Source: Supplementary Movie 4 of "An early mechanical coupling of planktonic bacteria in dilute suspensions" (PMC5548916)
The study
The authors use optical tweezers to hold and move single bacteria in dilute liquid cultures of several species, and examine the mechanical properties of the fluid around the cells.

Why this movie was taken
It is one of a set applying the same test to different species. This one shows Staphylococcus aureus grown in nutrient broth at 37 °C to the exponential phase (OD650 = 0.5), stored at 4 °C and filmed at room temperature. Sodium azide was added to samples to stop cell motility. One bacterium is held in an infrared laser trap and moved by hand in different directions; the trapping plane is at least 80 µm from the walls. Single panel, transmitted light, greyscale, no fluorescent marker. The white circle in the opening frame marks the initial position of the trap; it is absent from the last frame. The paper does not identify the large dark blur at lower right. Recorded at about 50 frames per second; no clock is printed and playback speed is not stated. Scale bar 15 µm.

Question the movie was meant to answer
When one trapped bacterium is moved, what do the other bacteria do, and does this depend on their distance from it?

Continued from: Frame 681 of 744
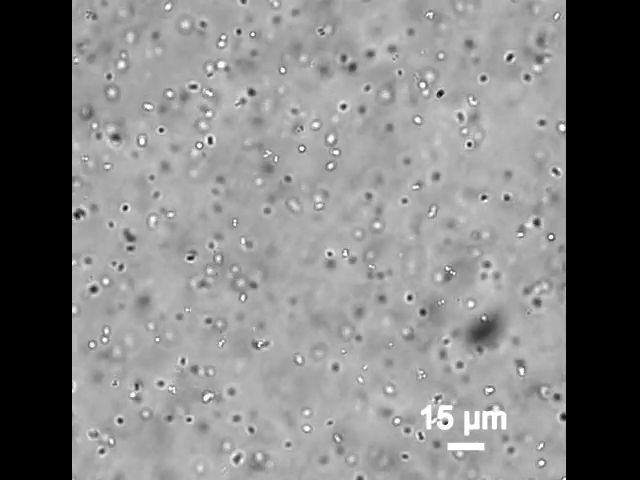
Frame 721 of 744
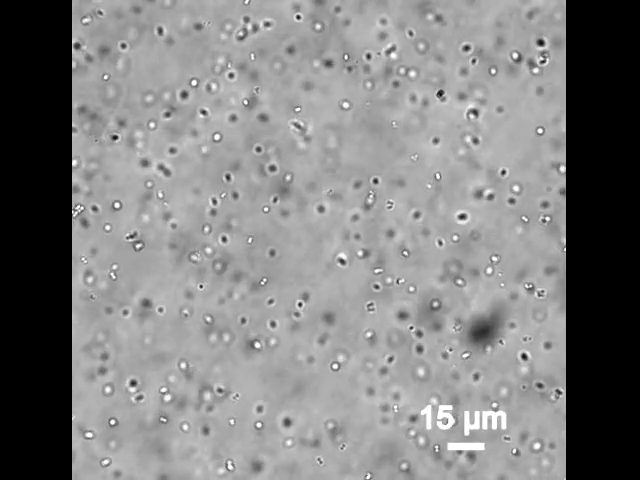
The trap has caught a new, small load, and the neighbours follow it again, but less far than before. A bright coccus or small doublet appears in the middle of the path by frame 683 and then shuttles about 55 µm along it, turning near frames 687, 695, 703, 710 and 717, and is partway out again at 721.

On these strokes, cells within 15 µm follow by about 2–4 µm, those at 15–25 µm by 2–2.5 µm and those at 25–35 µm by about 1 µm on most strokes; clusters on the far flank barely move. The clump dragged before the loss moved cells at the same distances roughly twice as far over an equal stroke, so the response depends on how much the trap holds. Viscous drag predicts that. For a doublet I would estimate about 2.5 µm at 10 µm and 1.3 µm at 20 µm, so these swings exceed drag only modestly, and polymer links need contribute little.

A trio of cocci beside the dark blur turns gradually from dark and blurred to small and bright while staying nearly in place, and many other cells also change focus. Sinking is far too slow for this, so refocusing is likely, although slow three-dimensional flow, seen as steady outward drift, may add to it.

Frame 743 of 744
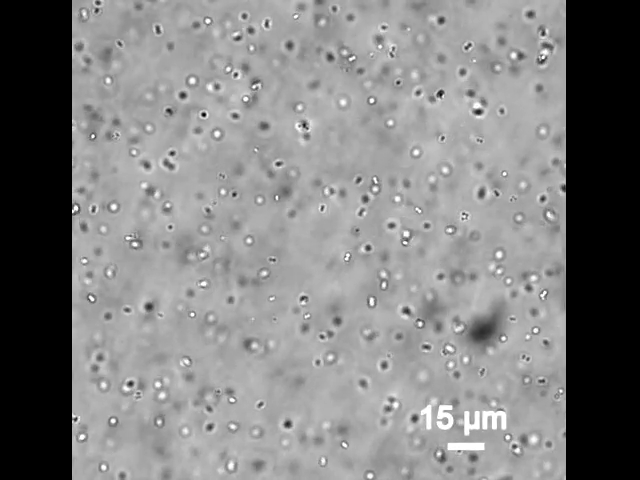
The trap keeps its small load, and the neighbours reverse with it until the end. The bright coccus or doublet runs about 30 µm to the far end of the crossing path by frame 725, returns 55 µm to the dark blur's level by about 732, goes out equally far by 740 and is some 20 µm back at the end.

The response depends on distance and on the load. On the strokes to 725 and 733, cells within 15 µm follow by about 3 µm, those at 15–25 µm by about 2 µm and those at 25–35 µm by just over 1 µm. Near 731–735 the load passes through other cells, and by 743 two bodies travel together. The outward stroke from 733 to 739 then moves cells within 15 µm by about 5 µm, those at 15–25 µm by nearly 4 µm and those at 25–35 µm by about 2 µm.

The larger swing is therefore probably due to a captured neighbour. For a doublet I estimate drag of about 2.5 µm at 10 µm and 1.3 µm at 20 µm, so the first strokes exceed it only modestly and the last more clearly. Several cocci pass from dark through nearly invisible to bright, so their depth keeps changing. The movie ends with distance-dependent coupling shown, but polymer links unseen and recoil not evident.

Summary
Staphylococcus aureus has no flagella, and azide blocks its respiration, so its cocci, doublets and small clusters should move only passively, by Brownian motion, drift or pulling. The laser turns one cell into a handle on its surroundings, which transmit force by viscous flow, unseen polymer links or both. After an opening still, the trapped load shuttles 55–60 µm along one straight line from frame 85: fast at first (about 8 frames per stroke, roughly 0.16 s if playback matches recording), more slowly from about 199 to 502, and fast again from 523. Near 611 the path turns by a right angle and the neighbours' motion turns with it. The load varies: a single coccus around 101–127, a string or clump from 235, lost at 297, replaced by about 320, reduced to a few cocci at 523, lost again at 669 and replaced by a small load by 683. Cells also drift steadily outward by 1–2 µm per 50 frames. The dark blur is dirt in the optics, because it recurs at the same place in another species' movie.

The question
The other bacteria follow the trapped load in its direction and reverse with it, without resolvable delay. The response weakens with distance. With a small load (frames 687–740), typical shifts per stroke are about 3.5 µm at 10 µm from the path, 2.3 µm at 20 µm, 1.3 µm at 35 µm and almost nothing beyond 60 µm. With a multicellular load (319–502) they are about 7, 4.5, 3.5 and 1 µm. My drag estimate for a doublet is about 2.5, 1.3 and 0.8 µm at 10, 20 and 35 µm. The movie therefore answers the question clearly for following and distance, but only partly for cause. Shifts exceed single-doublet drag by about one and a half times or more, which allows polymer links, but cells hidden above or below the trap could do the same. The set's own description calls the coupling here shorter than in the other species.

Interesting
First, the load repeatedly gathers and sheds cells (99, 187–193, 235, 297, 523, 597, 669), and the neighbours' response rises and falls with it. Sticky strands could reel cells in, but the laser may simply trap extra ones. Capture is well supported; its cause is uncertain. In aggregating S. aureus strains the glue is a polysaccharide, broken by metaperiodate but not by DNase or proteinase K (PMC3399816), whereas DNase disperses small B. subtilis aggregates (PMC9966259). Compare capture and coupling in washed cells, mutants lacking the polysaccharide, DNase-treated cells and inert beads at equal density.

Second, cells at similar distances respond unequally (frames 381, 499), which could mean patchy polymer links. Confidence is low to moderate, because depth and position along the stroke also matter. Map three-dimensional displacements around one verified doublet, with tracer beads, before and after breaking the polymers.

Third, when the load is lost (297, 669) or pauses (513–521), neighbours stop within about two frames and do not spring back. This argues against slow elastic recoil and fits viscous flow or a heavily damped matrix; recoil faster than about 0.04 s would be missed. Confidence is moderate. Release a doublet abruptly at fixed focus, film faster, and use cell-free spent medium with beads as a control.

